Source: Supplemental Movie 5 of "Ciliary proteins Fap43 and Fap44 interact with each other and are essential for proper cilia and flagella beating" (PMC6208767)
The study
The authors examine two conserved WD-repeat proteins of motile cilia, Fap43p and Fap44p, in the ciliate Tetrahymena thermophila. They disrupt the genes and examine swimming, cilia beating, growth and feeding, and compare the cells with wild type and with mutants in inner dynein arm heavy chains.

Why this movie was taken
It belongs to a set of low-magnification recordings of freely swimming cells. This one most likely shows FAP44coDel cells, in which part of the FAP44 gene was deleted from the macronucleus; another strain of the set cannot be fully excluded. There is a single greyscale panel with no fluorescent marker described. The file has 120 frames. No clock, scale bar or label is visible in the frames supplied. The paper measures swimming paths over 3.2 s, but whether the movie covers exactly that time is not stated.

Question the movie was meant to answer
How do cells of this strain swim, in speed and path?

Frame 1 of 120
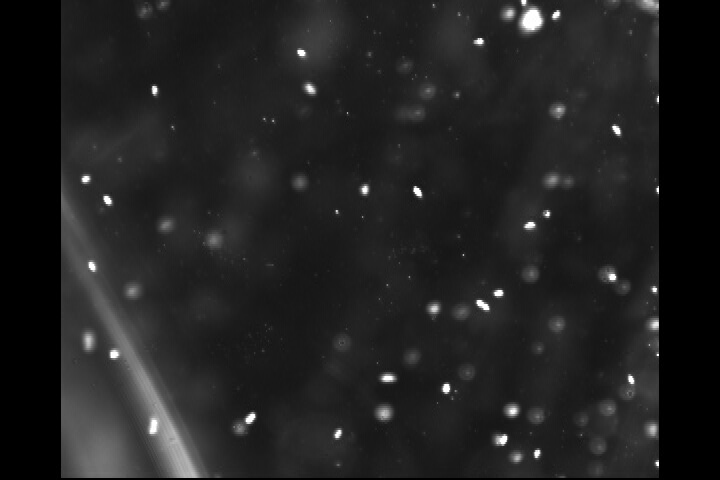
Each Tetrahymena is a single cell, normally about 50 µm long, driven by hundreds of motile cilia arranged in rows along its body. In each cilium, dynein motors slide neighbouring microtubule doublets, and the axoneme converts that sliding into bending. Outer dynein arms mainly support beat frequency, while inner arms shape the bend. Coordinated, slightly oblique power strokes normally push the cell forward along a helical path as it rotates on its long axis. In Chlamydomonas, the counterparts of Fap43p and Fap44p belong to a tether and tether-head complex that associates with the heavy chains of the two-headed inner arm I1/f and regulates them (PMC6367277); it probably restrains their motor heads. If these are FAP44coDel cells, the movie asks how much propulsion and steering survive when that tether is disturbed.

At the start, the cells are dispersed through the fluid at several depths: sharp, light-scattering bodies lie near focus, and the faint discs are probably cells above or below it. Many of the sharp cells are elongated, so the mutant has kept a recognisable long axis, and these axes point in many directions, with no obvious common heading. Individual cilia are unresolved, and one frame cannot separate swimming cells from stalled ones; speed and path must come from later displacement.

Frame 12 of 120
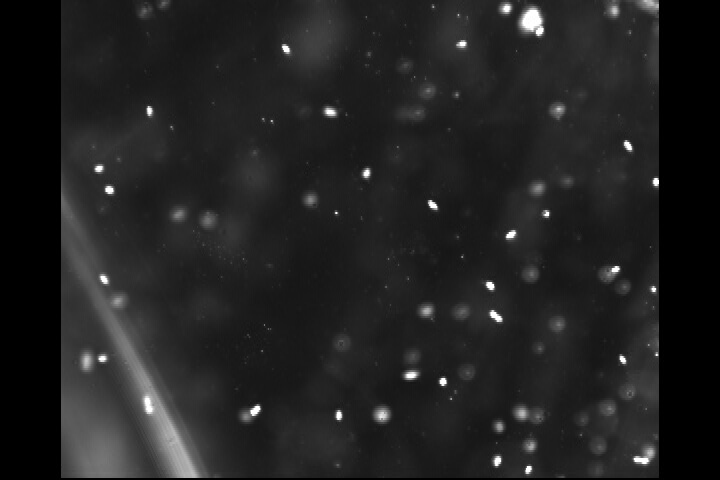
Propulsion survives in this strain: the cells swim themselves along their own long axes, so their ciliary rows still beat with a net rearward power stroke. Sharp cells advance roughly one to two body lengths, neighbours head different ways, and the fine specks barely move, which rules out bulk flow. At this scale inertia is negligible, so steady displacement needs continuous beating; the still-active outer arms probably supply much of that drive, although beating itself is unresolved.

Paths are mostly smooth. One horizontal swimmer near the centre of the population dips and then lifts its axis as it advances, fitting rotation on a helix or gentle curving. Close to a two-lobed body, possibly a dividing cell or a pair, another cell swings its axis and changes heading, perhaps after contact. No swimmer I can follow clearly backs up.

My earlier reading of the faint discs was too broad: some move and are probably defocused swimmers, but many stay put and may be immotile cells or debris. Without a clock or wild type alongside, slowing cannot be judged.

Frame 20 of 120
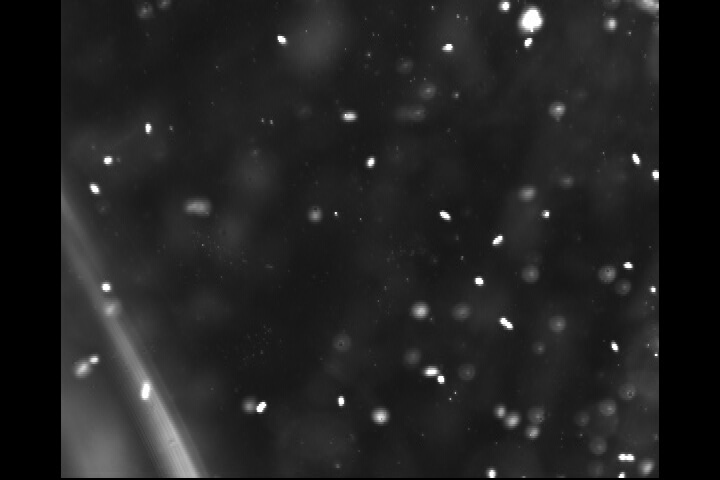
The swimmers keep propelling themselves along their long axes, and several add a rhythmic body wobble that fits a helical path. One isolated cell flattens its axis and then steepens it again while travelling in one direction. Another progressively foreshortens without stopping, so it probably tilts out of the focal plane. This suggests that the ciliary rows still deliver oblique as well as rearward thrust, making the cell roll as it advances, although the roll itself is unresolved. Since a lone cell swings its axis, I put less weight on contact as the cause of the earlier swing.

The two-lobed body advances as one unit, lobes in tandem. That favours a dividing cell, whose halves share a swimming axis, over a conjugating pair, which usually lies side by side.

Sharp cells advance about one to one and a half body lengths, with no obvious pauses or reversals. Two blurred swimmers converge until their images overlap, but they may be at different depths. Several faint discs stay put.

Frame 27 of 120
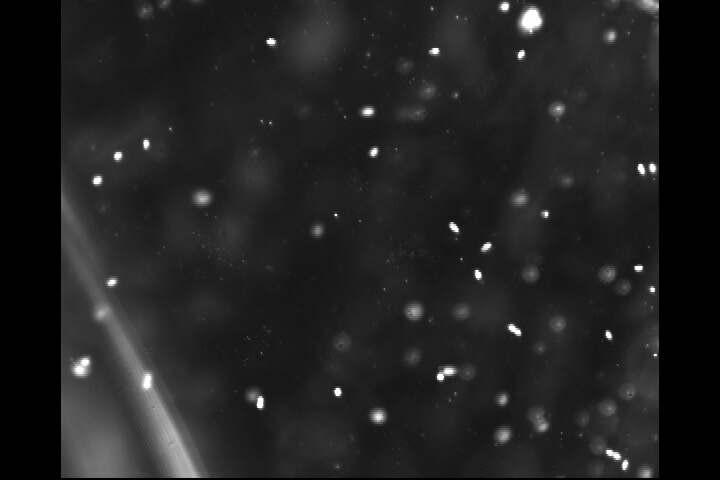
The cells keep swimming steadily, and close encounters hardly disturb them. One horizontal swimmer slides past a small, nearly stationary neighbour while keeping its course, so the two are probably at different depths or touch only lightly. Two blurred swimmers that lay close together also part without sticking.

Progress is uneven across the population. Some cells cover well over a body length, whereas one near the two-lobed body moves about half a length while its axis swings from oblique to nearly upright. A helical swimmer seen in projection makes less apparent headway when it tilts in depth, but weaker or less coordinated beating in some cells could look the same. With Fap44p disturbed, I1/f arms might shape bends less reliably; this movie cannot show that.

The first two-lobed body still advances as a unit, lobes in tandem. A second tandem body near the crowded edge also moves along its long axis while turning slightly, so probable dividers keep coordinated propulsion. No swimmer clearly reverses.

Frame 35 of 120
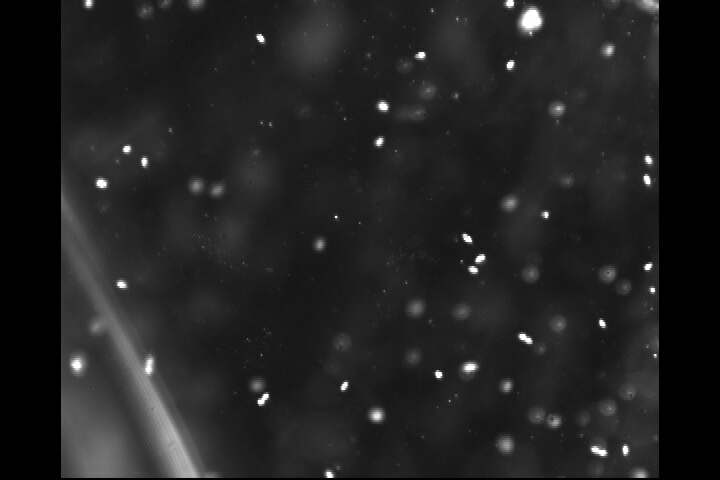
The strain still propels itself forward, but progress differs greatly between cells. Two neighbours at the crowded edge swim past each other in opposite directions, so each is driven by its own cilia. The horizontal swimmer covers about one and a half of its own lengths and crosses a stationary faint disc without deflection, which suggests the two lie at different depths.

In the trio near the first two-lobed body, one cell runs straight along its axis. Another swings steeper, then oblique again while advancing, as expected for a helix. A third turns steadily from nearly upright to nearly flat while gaining only about half a length. Helical tilt or a turn could explain this, as could uneven beating along its rows; I cannot separate them.

Both tandem bodies travel on as units, and a third near the lower edge pivots with little advance, so probable dividers vary too. A few compact sharp bodies stay put, so sharpness alone does not identify a swimmer. No reversal is clear.

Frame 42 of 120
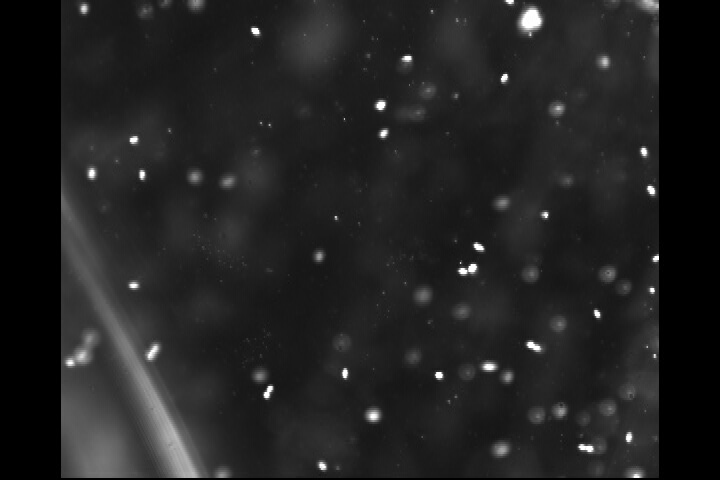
The cells keep a steady forward drive, and their low-progress phases look temporary. The third tandem body, which earlier pivoted, now advances along its oblique axis, so its cilia had not lost propulsion; a helical swing or turn is the likelier explanation. In the trio, the cell that flattened its axis now travels about a body length along its new direction. The neighbour behind it closes in, and both shorten in outline, probably tilting in depth. Neither recoils, as an avoiding reaction with ciliary reversal would require.

High in the field, a cell that has swum briskly toward the crowded side slows almost to a stop, shrinks to a compact outline, and begins to head back nearly the opposite way with no neighbour close by. The foreshortening suggests that it wheels round through the depth of the fluid; a brief ciliary reversal is less likely but cannot be excluded, because its front end is not marked. Steering is therefore less uniform than the straight swimmers suggest.

The horizontal swimmer has moved clear of the faint disc, which stayed put, supporting the view that they lay at different depths. Many sharp single cells gain about a body length, while a few compact ones remain still. Any I1/f defect leaves sustained swimming intact here, but slowing needs a wild-type comparison.

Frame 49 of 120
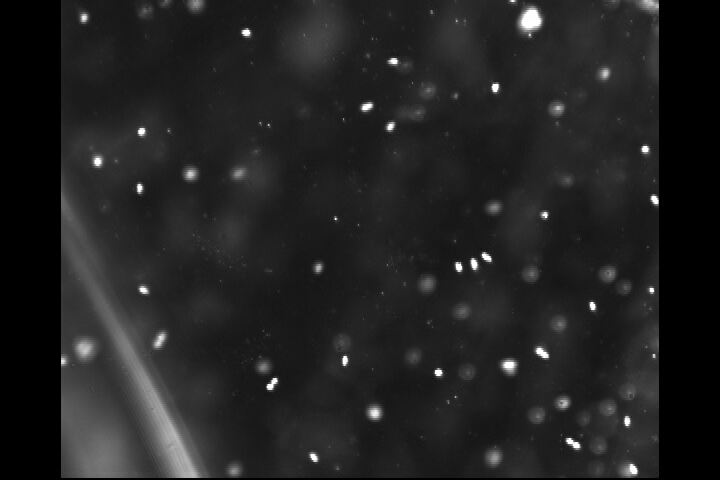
The cells hold a steady forward drive while their axes keep swinging, as expected if oblique ciliary thrust turns each cell along a helix. In the trio, the two cells that had shortened in outline lengthen again and swing toward upright, gaining only about half a length, while the third runs past them the opposite way along its own axis. None recoils. The flattened cell's return toward upright makes me less sure that its earlier swing was a lasting change of path; it may have been one phase of a helix.

A flat-lying swimmer gives a cleaner measure: it advances evenly by more than a body length and does not brake as its image overlaps a blurred neighbour, so the two probably lie at different depths. The tandem body at the crowded edge goes from flat to oblique while still advancing as a unit, so probable dividers share this wobble. Its cause within the cilia, normal or I1/f-related, is not visible here.

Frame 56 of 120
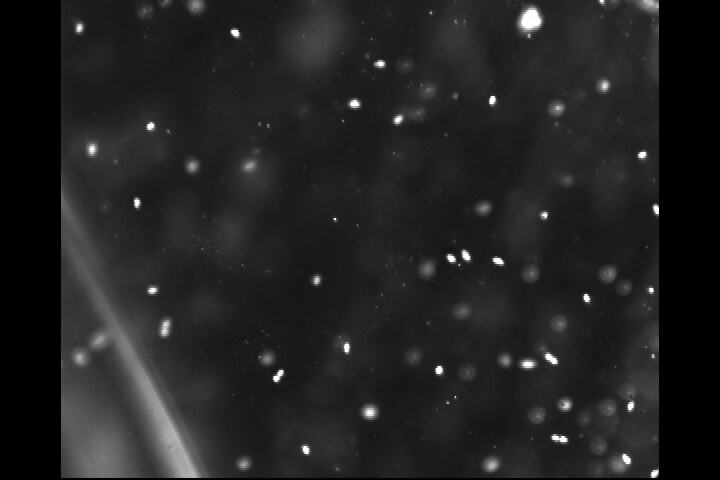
The cells keep their forward drive after close passages, which strengthens the case that they pass at different depths or only touch lightly. The flat-lying swimmer emerges from its overlap with the blurred neighbour and gains about a body length, while the neighbour drifts away on its own course. Beyond the curved border, two blurred cells also pull apart from a merged image. Neither pair sticks, and no swimmer recoils as it would in an avoiding reaction.

In the trio, the two near-upright cells lean oblique again and travel side by side, while the third continues the opposite way with its axis flatter. Their repeated swings fit helical swimming better than lasting turns. The tandem body at the crowded edge swings from oblique to nearly flat while moving forward, and the first one advances along its axis; both remain joined, with no sign of separation if they are dividing. The rows therefore still produce sustained thrust; whether I1/f disturbance changes the wobble remains unresolved.

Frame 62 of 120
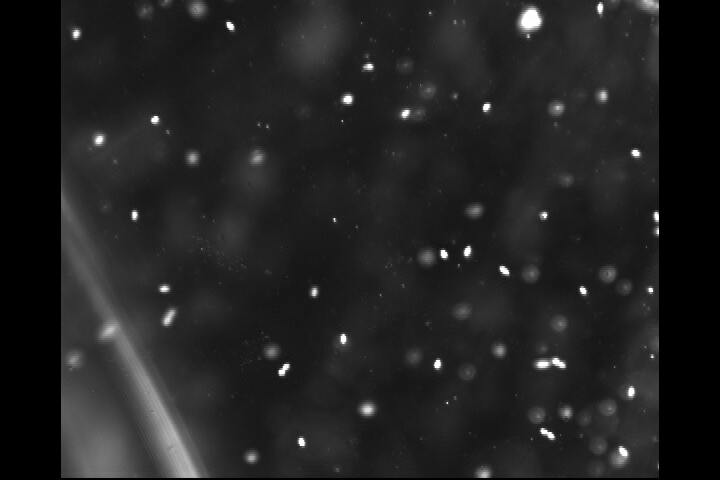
The cells keep up their thrust while their axes go on swinging, so helical swimming still explains most of the path. The flat-lying swimmer makes the clearest case: it moves evenly by about a body length and catches up with a two-lobed body ahead that covers roughly three-fifths as much, until their ends almost meet. Neither recoils or visibly slows, so any contact has not triggered an avoiding reaction; they may still be at different depths. The flat-lying cell is one of the fastest in the field, whereas the two-lobed body moves at a typical pace, so being caught up does not show weak beating in the slower one.

In the trio, the side-by-side pair comes apart: one cell steepens and moves off, while its partner swings through upright and gains little ground. They were therefore not joined or travelling as a unit. The third steepens as it swims the opposite way.

The tandem body at the lower crowded edge swings from nearly flat back to oblique while advancing, reversing its previous tilt. That favours a repeating wobble over a lasting turn.

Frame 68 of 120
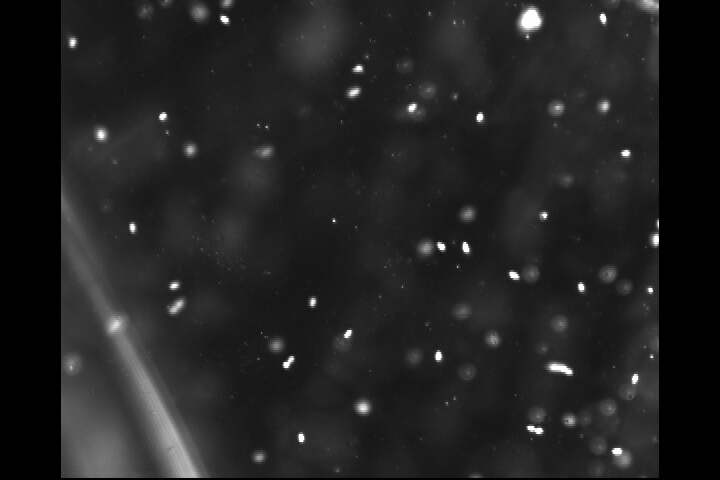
The cells keep driving forward through a very close approach. The flat-lying swimmer catches the slower two-lobed body ahead until their images merge into one bent rod, which keeps advancing. Neither recoils, so there is still no avoiding reaction; because the overlap is new, sliding past at different depths, brief contact and pushing all remain possible.

The tandem body at the lower crowded edge gives the best evidence for a regular helix. It swings gradually from oblique back to nearly flat while advancing over half a length, continuing an alternation that has repeated about every 11 frames. Regular axis swings during net advance fit oblique thrust from rows that remain coordinated, even if I1/f tethering is disturbed.

High in the field, the cell that turned back earlier makes a second about-turn. It slows while compact, then lengthens and speeds up toward the crowded side again, so it is probably circling on a path seen nearly edge-on, and its foreshortening at the turn is a swing through depth. Two other swimmers move off faint, stationary discs that they had partly hidden, supporting separate depths.

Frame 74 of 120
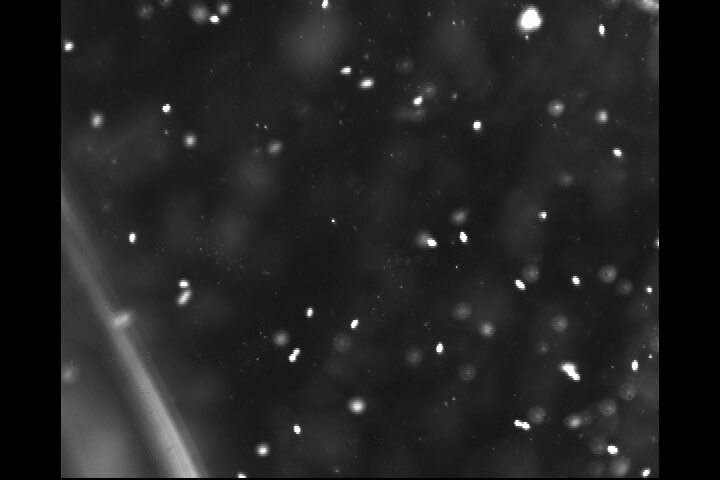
The cells still propel themselves forward when their images overlap. The flat-lying swimmer gains on the two-lobed body, and their bent rod shortens and thickens at the rear as the joint axis steepens. The faster cell therefore seems to slide over or beside the slower one rather than simply push it from behind, although contact and some shared turning remain possible. Neither recoils, so no avoiding reaction is evident.

The tandem body at the lower crowded edge tilts to its steepest and starts to flatten again while advancing about two-thirds of its length, which is the next half-swing of the same rhythm of about 11 frames. Such a steady period means that its rows keep both the forward and the sideways part of their thrust constant from one turn of the helix to the next.

High in the field, two neighbours pass each other in opposite directions and separate, each driven by its own cilia; one is the cell that has just turned back. Below them, a swimmer partly covers a stationary faint disc without stopping, probably at another depth. Propulsion clearly persists; any I1/f contribution to the wobble remains untested here.

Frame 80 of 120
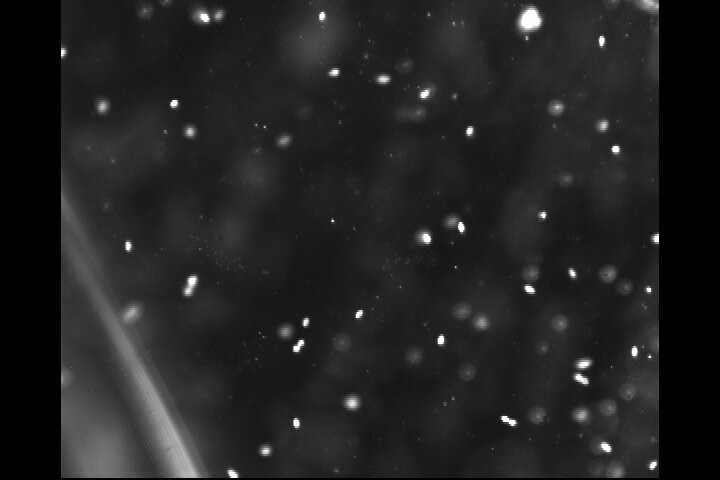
The flat-lying swimmer and the slower two-lobed body come apart, so their overlap was a passage, not a lasting attachment. The single cell draws level and swings its axis from oblique through flat to the opposite tilt, while the two-lobed body stays oblique and both keep advancing. That independent turning weakens the idea of one cell pushing the other. The single cell's swing could be a phase of its helix or a deflection by contact or by flow from its neighbour's cilia. Neither recoils.

Near the curved border, a compact cell and an elongated one start with a gap between them and close up into one two-lobed outline. Overlap can therefore imitate a divider, so only bodies that hold this shape for long, like the tandem one at the lower crowded edge, support that reading. That body flattens, then swings back toward its usual oblique angle while gaining about three-quarters of its length: coordinated thrust persists, with the same regular wobble.

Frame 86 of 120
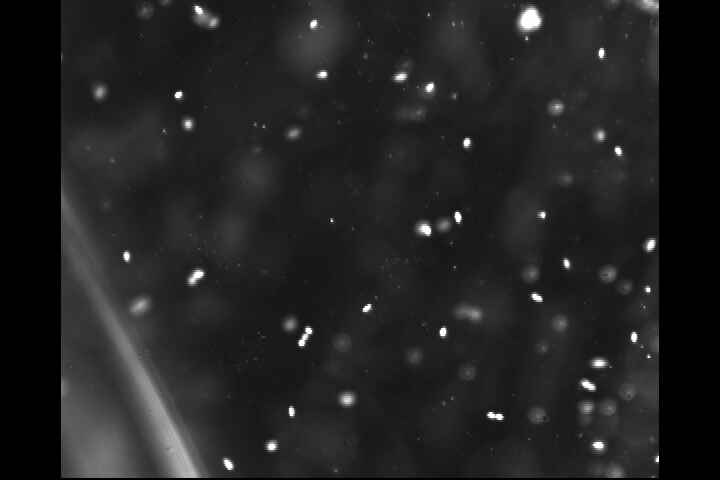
The single cell and the slower two-lobed body now leave their close passage on separate courses, so both retain independent propulsion. The single cell runs on by about a body length, its axis swinging back from oblique to flat without a renewed pause or turn, while the two-lobed body covers roughly half that distance and angles away. The reversal of the single cell's tilt favours a helical phase over a lasting deflection by contact.

A new meeting forms near the population's centre: a compact cell and a two-lobed body close on each other from opposite ends until they make one chain. Neither recoils, but actual contact is unproven.

Near the curved border, the newly formed two-lobed outline persists and advances with both lobes turning together. They may be close neighbours or loosely coupled, so I now trust a quick "passing overlap" reading less there. The tandem body at the lower crowded edge steepens briefly and flattens again while gaining about three-quarters of its length, so thrust and wobble both continue.

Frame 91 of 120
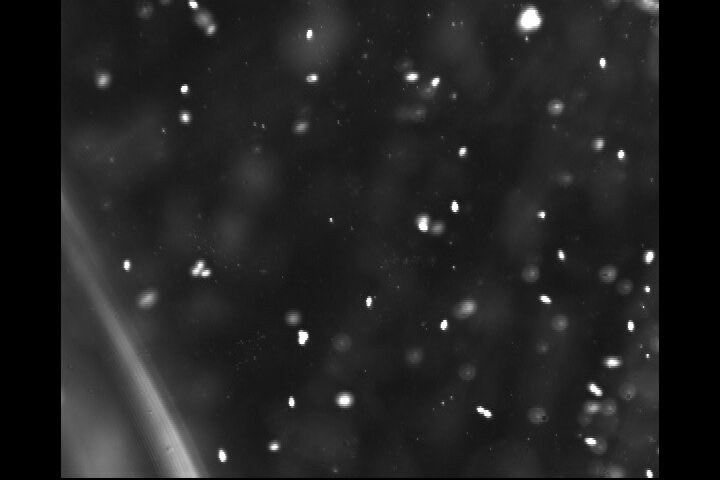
The cells keep swimming through close meetings, and two such meetings now look like passages rather than bonds. Near the curved border, the two-lobed outline opens into three corners as a compact cell slips out beside an elongated oblique partner. A divider would hold its lobes in tandem, so I withdraw the suggestion of loose coupling there and return to a passing overlap, with or without brief contact.

At the population's centre, the three-lobed chain shortens to a dense clump, so the compact cell and two-lobed body are probably sliding alongside or across each other in depth. Neither recoils, so there is still no sign of an avoiding reaction.

The flat-lying swimmer gains about four-fifths of its length with its axis still flat, while its slower two-lobed former neighbour gains about two-thirds of that distance. The tandem body at the lower crowded edge tilts from flat to oblique as it advances, still intact. Its ciliary rows thus maintain coordinated thrust with the familiar wobble, and nothing here isolates an I1/f effect.

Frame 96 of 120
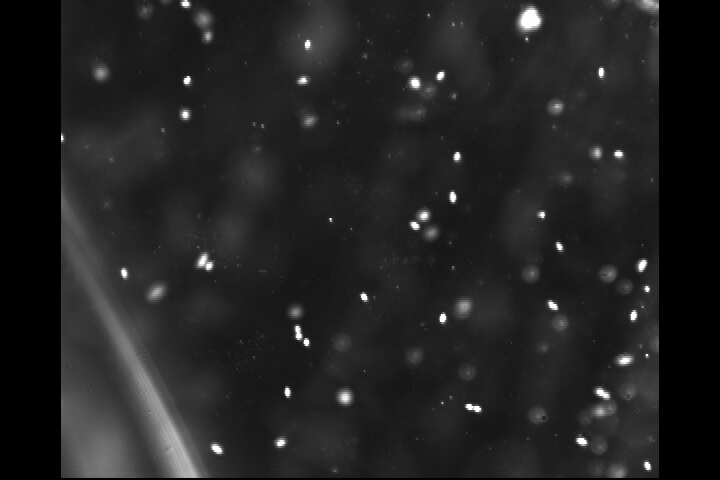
The cells keep propelling themselves independently, and two crowded groups begin to sort out. At the population's centre the dense clump opens into the two-lobed body and a compact cell at its lower end, with a thin gap between them. A second merged body higher up splits into two cells, which then move off side by side in much the same direction while a blurred neighbour drifts past. Neither group shows a clear recoil, so these were probably passages with at most brief contact.

Near the curved border the compact cell stays beside its elongated partner, and both move the same way by about half a length. My return to a passing overlap there was premature: parallel swimming or loose coupling is still possible.

The tandem body at the lower crowded edge flattens again while gaining about two-thirds of its length, and the flat-lying swimmer advances by most of its own. By contrast, one upper cell swings from nearly upright to flat almost in place, and an isolated cell beyond the central meeting, which had been swimming steadily, slows and begins to bend its path round. Neither has a neighbour in contact, so real turns from uneven thrust around the body are possible, as are helical phases seen in projection.

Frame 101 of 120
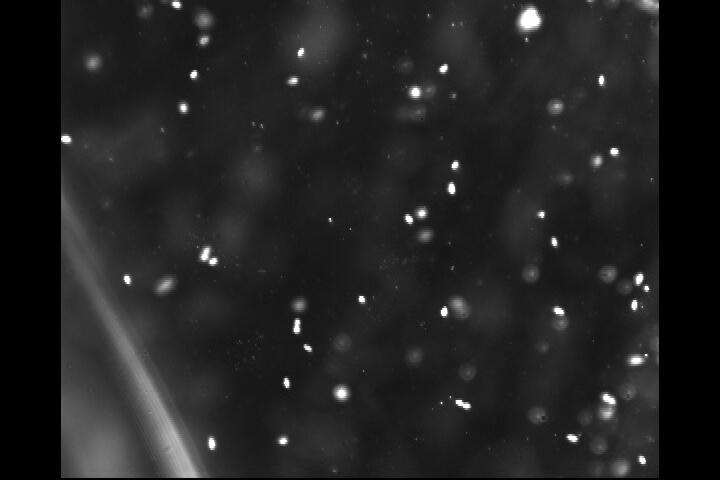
The cells keep driving themselves forward, and the meeting at the population's centre now ends as a passage. The compact cell and the two-lobed body draw apart, clearly widening the gap between them, while the two-lobed body keeps its line. The compact cell, already clear of its neighbour, begins to swing its axis from upright toward flat and slows slightly. This may be a helical phase, a delayed effect of the encounter, or a spontaneous turn. They were in any case not lastingly joined.

Near the curved border, the compact cell and its elongated partner instead move together by about half a length, keeping their spacing. That strengthens parallel swimming or loose coupling over a simple crossing, though contact is unresolved.

The tandem body at the lower crowded edge flattens, then tilts again while advancing most of a length, so its wobble continues. Two further pairs of near-upright cells now swim toward each other, one right of centre and one at the crowded edge. Neither pair has met, and none of these four swimmers reverses. Sustained forward thrust persists, while beating defects within the cilia remain beyond this view.

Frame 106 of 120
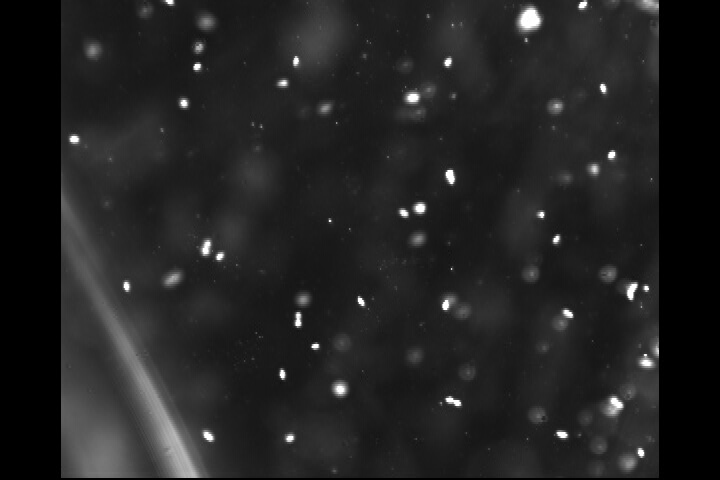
The cells still drive forward without backing up when they meet head-on. The near-upright pair right of centre closes steadily, forming one long outline that then shortens to little more than one cell's length; the pair at the crowded edge likewise merges into a bent rod. In Tetrahymena, strong stimulation of the front end can trigger an avoiding reaction with backward swimming (PMC5832702), driven by calcium-dependent ciliary reversal (PMC5497023), but no recoil is seen here. The cells are probably sliding beside or over each other, though a weak contact or a reversal after this moment remains possible.

The compact cell that left the central meeting completes a turn of about a right angle and swims off sideways along its new axis. Its earlier axis swing was therefore a real change of course; whether the encounter caused it is unknown. High in the field, the cell that has already turned back twice bends round again, with no collision, which supports circling in that cell.

Near the curved border, a gap now opens between the compact cell and its elongated partner, although both still advance. This undoes my case for loose coupling: they look like independent swimmers.

